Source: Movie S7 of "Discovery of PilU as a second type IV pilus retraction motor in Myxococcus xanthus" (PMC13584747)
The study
The authors compare a parent strain with mutants lacking individual type IV pilus genes, and test how PilT-like ATPases of the pilus machinery and extracellular calcium affect social (pilus-dependent) motility of this rod-shaped soil bacterium.

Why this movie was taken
It is one of a set filming the parent, ΔpilA, ΔpilT and ΔpilU strains with or without 2 mM CaCl2. This one is the ΔpilT deletion mutant without added CaCl2, in a background (parent DK1217) that lacks the other, adventurous (gliding) motility system. Cells were placed on a 0.5% agar pad with 0.5% CTT medium and kept at 33°C for 1 h before imaging. Single panel, transmitted light (label IX-PH3, apparently phase contrast), 60x oil objective; no fluorescent marker. The paper states 30 min at 16 s intervals, but the printed clock runs from about 0:00:23 to 0:44:02 over 108 frames (about 24.5 s per frame if even), so timing is uncertain. Scale bar 20 µm.

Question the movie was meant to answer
Do individual cells of this mutant move on the surface without added calcium, and if so, how many and how?

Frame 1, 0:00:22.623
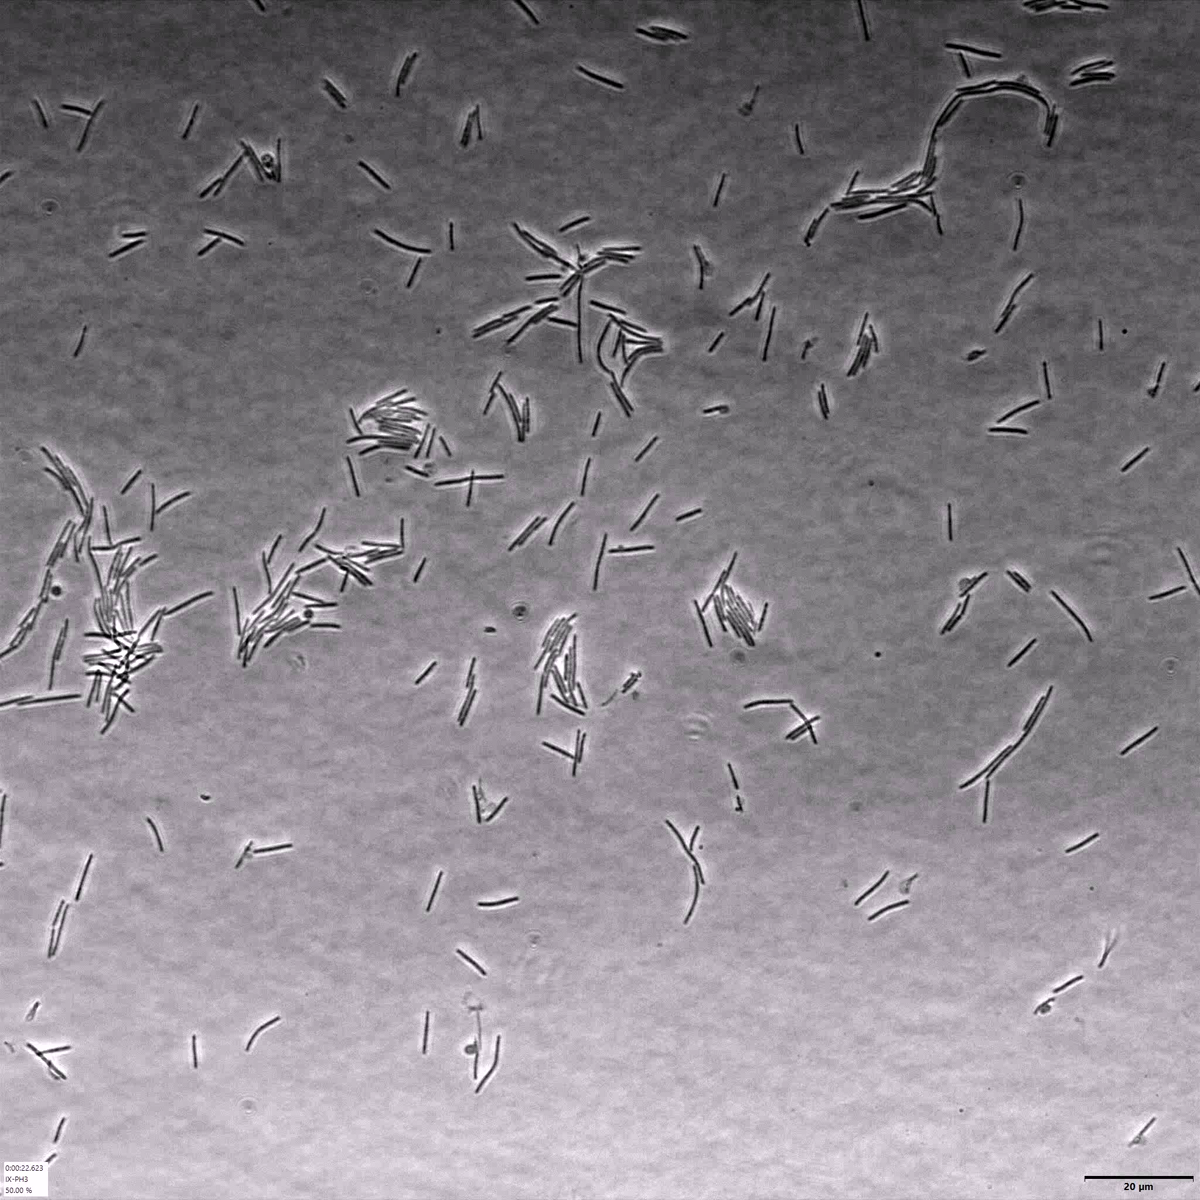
Each dark rod is a Myxococcus xanthus cell, seen by its phase contrast alone. In this species, type IV pili assemble at one cell pole at a time. The ATPase PilB drives extension by adding PilA pilin subunits at the base, the tip sticks to the surface, a neighbour or secreted polysaccharide, and PilT normally powers the retraction that drags the cell forward, pole first. These cells lack PilT, and their parent lacks gliding motility, so pili should be the only active way to move. Earlier work found that M. xanthus pilT mutants make pili but are defective in social motility. The movie asks whether individual cells still move without added calcium, perhaps through another retraction ATPase or slow, unpowered retraction.

After an hour on the agar, the population is sparse and mixed. Many rods, mostly about 5–8 µm long, lie alone, far more than a cell length from a neighbour, which makes them good tests of individual movement. Others lie side by side in small rafts, cross one another in denser clusters, or join end to end in a long curved file. This contact could reflect pilus or polysaccharide adhesion, growth, or simple settling. A few pale, irregular bodies may be damaged cells. One frame cannot show which cells are moving.

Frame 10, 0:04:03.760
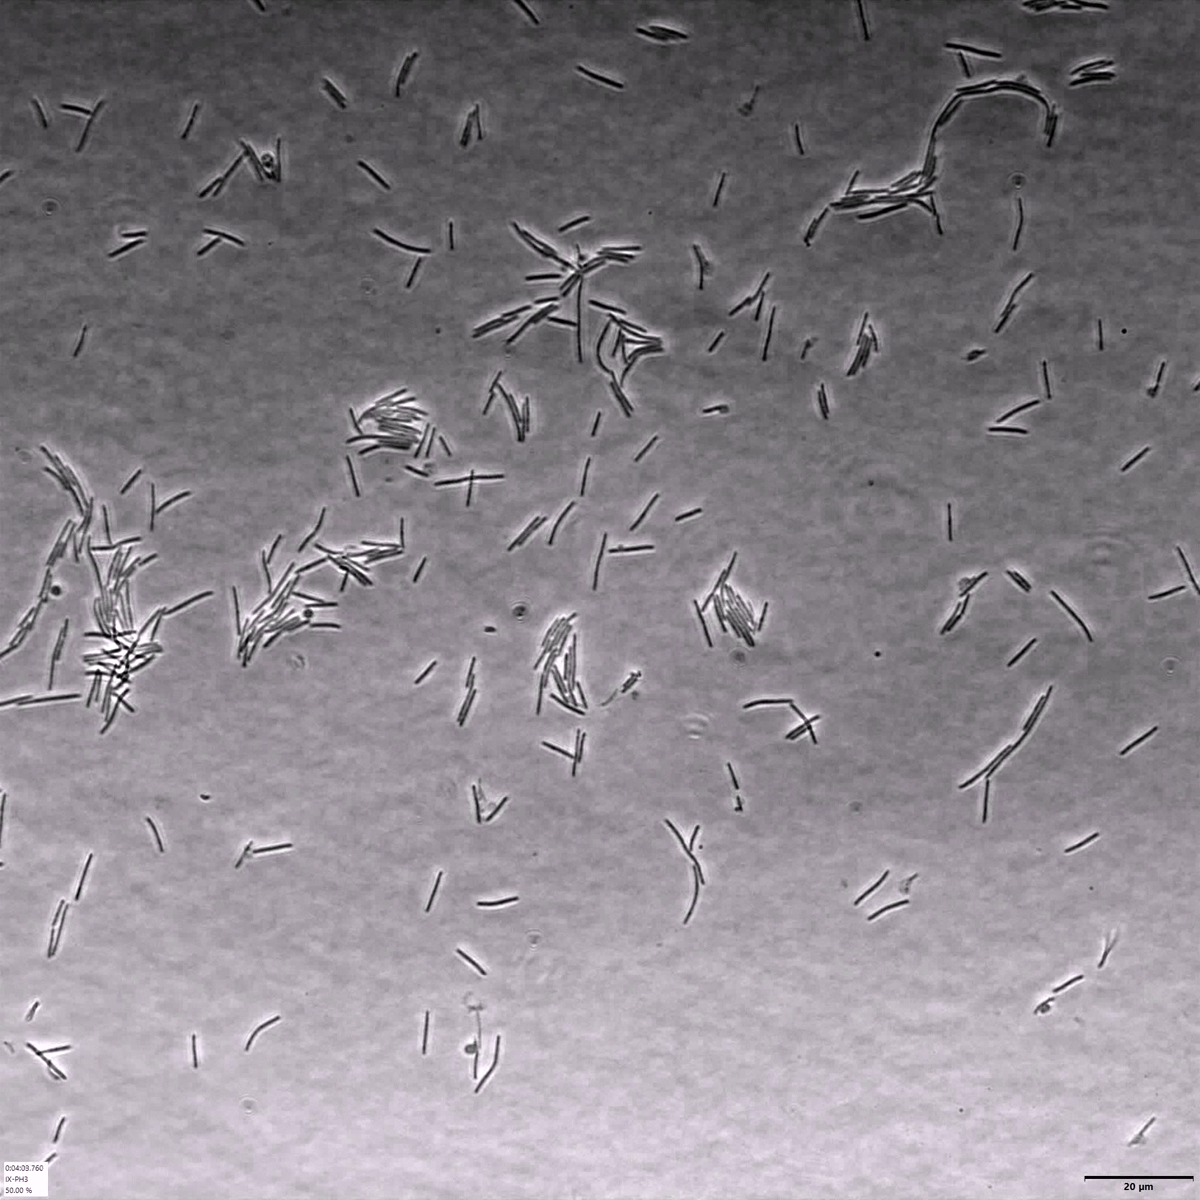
Over nearly four minutes, no cell clearly travels, turns or reverses. Isolated rods keep their position and angle, and so do cells in rafts, crossed clusters and the long curved file. Contact with neighbours, which provides polysaccharide for pili to grip, therefore brings no visible movement either. The rods do not drift or jiggle, so the agar and its thin liquid film probably hold them firmly.

Pilus-driven M. xanthus cells can cover micrometres per minute in other work, so movement at that pace should show here. The stillness fits the loss of PilT: pili may extend and attach, but without powered retraction they exert little pull. Any substitute retraction is too weak, slow or infrequent to detect so far. Poor pilus attachment without added calcium, or simple sticking to the agar, could look the same, and pili are not visible here. Growth over four minutes would be too small to see, and slow or rare movers may still appear.

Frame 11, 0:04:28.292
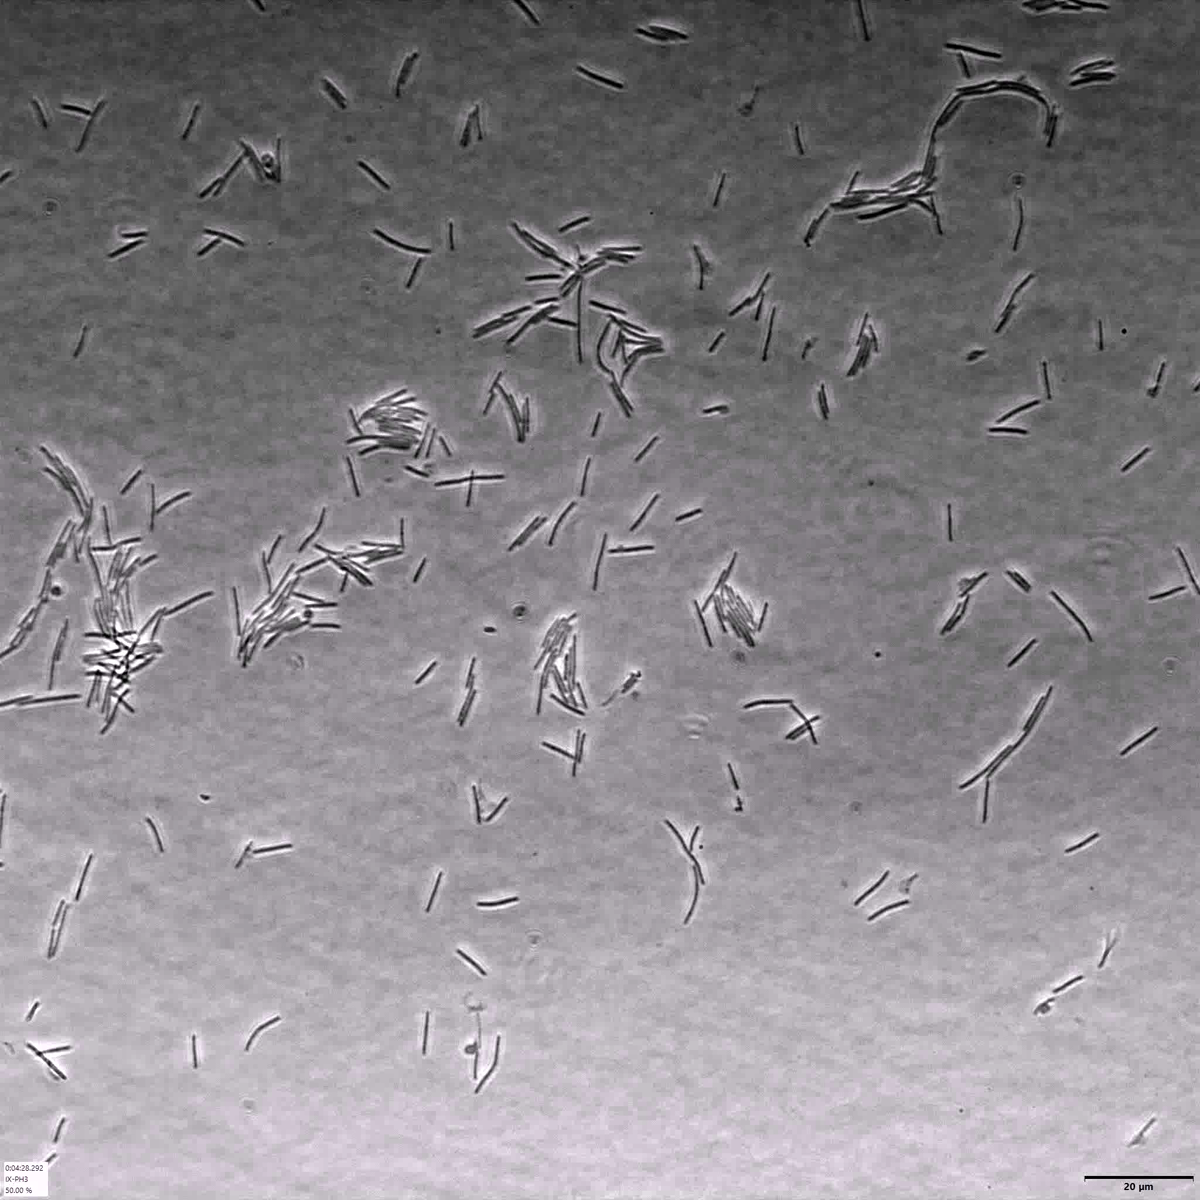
The ΔpilT cells stay put over these 25 seconds. Isolated rods, cells crossing or lying side by side in rafts, and the long curved file all keep their positions and angles, and no cell visibly advances, pivots or reverses.

So short an interval adds only a little: it argues against brief bursts, because a pilus pulling a cell even about half a micrometre, roughly 1 µm per minute, should show as a shifted pole. Wild-type pili in other work retract at around a micrometre per second, so a single strong, load-bearing retraction could in principle shift a cell within this time. Its absence fits missing PilT power, but cells held by the agar or pili that fail to attach without added calcium would look the same. Slow or rare movement, by spontaneous retraction or another ATPase, needs a longer comparison.

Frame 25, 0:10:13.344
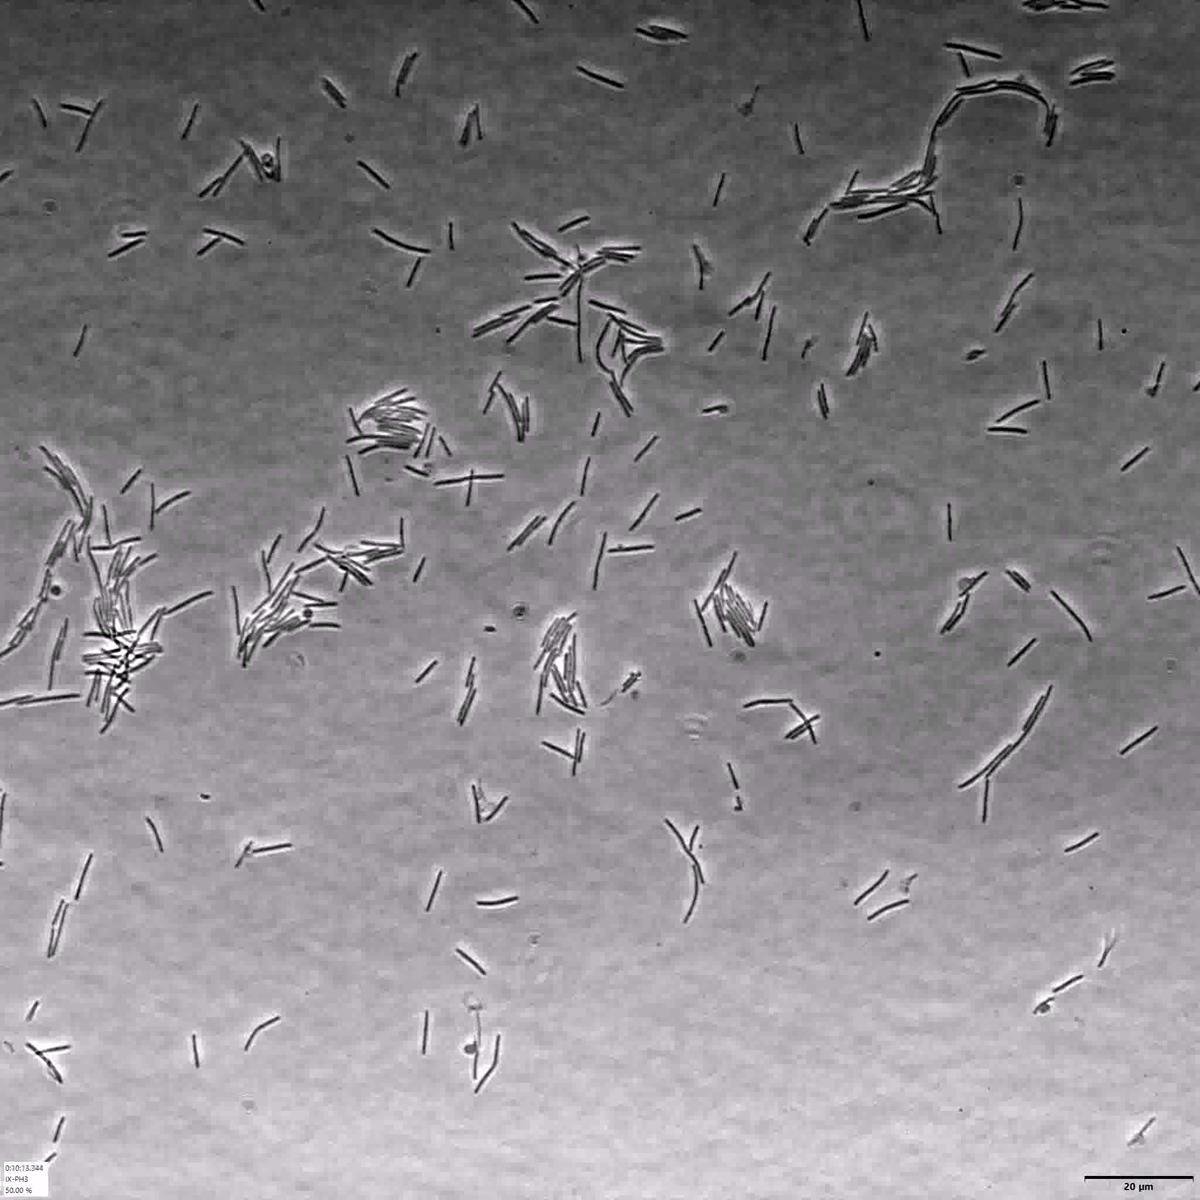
Almost all ΔpilT cells still hold their places, but two rods in one corner of the field swing sideways, the first shifts seen here. Starting near 0:06:30, a lone rod pivots by about 4°, one pole moving about 0.4 µm while the other barely moves. From about 0:07:20, the free end of a rod in a small forked group swings about 1.1 µm, most of it within a minute, until it meets the end of a thin body beside it. Neither cell swings back, and neither travels pole first.

A pilus could pull a pole sideways. The two swings, however, begin within about a minute of each other and some 25 µm apart, so a local shift of the liquid film, releasing bent or weakly held ends, is at least as likely. Elsewhere a sustained pull of even 0.1 µm per minute would have shifted a pole by about half a micrometre, so continuous creep looks unlikely for most cells.

In motile M. xanthus the pilus-bearing pole switches at reversals. If these cells still switch, pili at the other pole do not rescue travel either, but polarity cannot be seen here.

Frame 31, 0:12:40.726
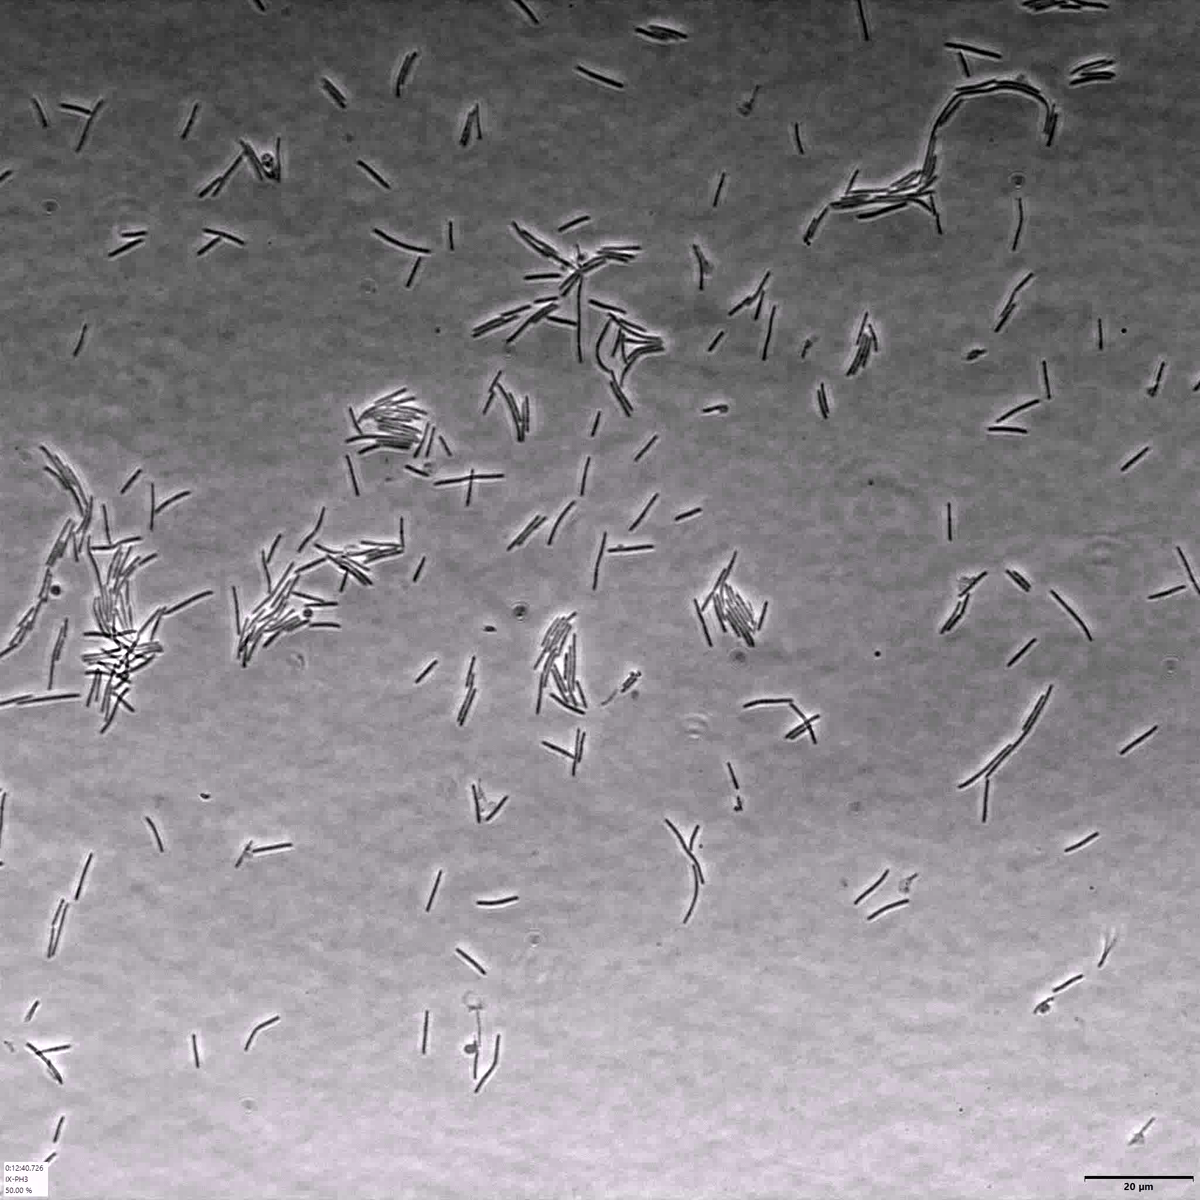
The ΔpilT cells remain stationary through another two and a half minutes. Isolated rods, rafts, crossed clusters and the curved file keep their positions and angles, and the two rods that swung sideways earlier stay in their new poses, so those shifts were single events rather than the start of travel.

What this adds is mainly a limit on rare movers. Roughly 400 cells have now been watched for about twelve minutes without any moving pole first, so such a pull probably happens less than about once per thousand cell-minutes. If an occasional pilus retracts without PilT, as spontaneous retraction does in some other bacteria, its force probably falls short of what is needed to free a rod from the agar. Small tugs below about half a micrometre would be hard to notice. The near-uniform stillness still cannot, by itself, separate lost retraction power from poor pilus attachment without added calcium or from adhesion to the agar.

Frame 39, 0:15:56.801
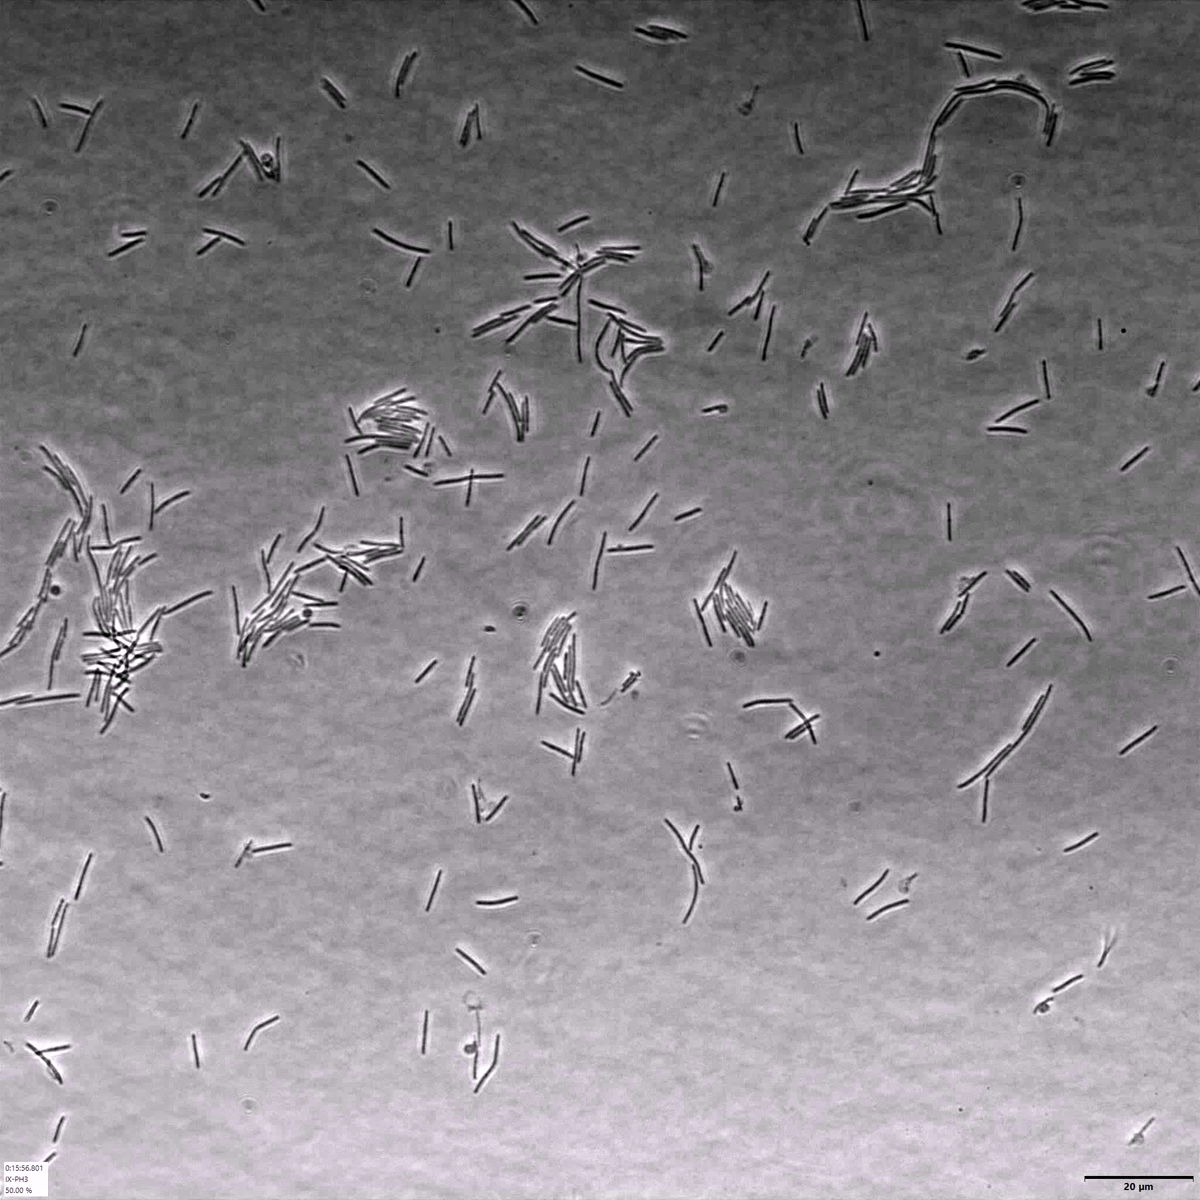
The ΔpilT cells again do not travel over these three and a quarter minutes. Lone rods, rafts and the curved file hold their positions and angles, and no cell leaves or joins a group.

The groups are informative in their own right. Retracting pili should pull on neighbours as well as on the agar. In Neisseria, for example, pilus retraction draws cells together into compact, constantly rearranging microcolonies. Here the rafts neither tighten nor loosen, cells in the crossed clusters do not realign, and the curved file neither shortens nor straightens. So no detectable net pulling acts between touching cells, which fits pili that lack PilT-powered retraction. Such pili might still tether neighbours passively, but they are not visible here, and cells simply stuck to the agar would look just as static. Growth is just becoming measurable: lone rods are typically about 0.15 µm longer than at the start, with no change in width.

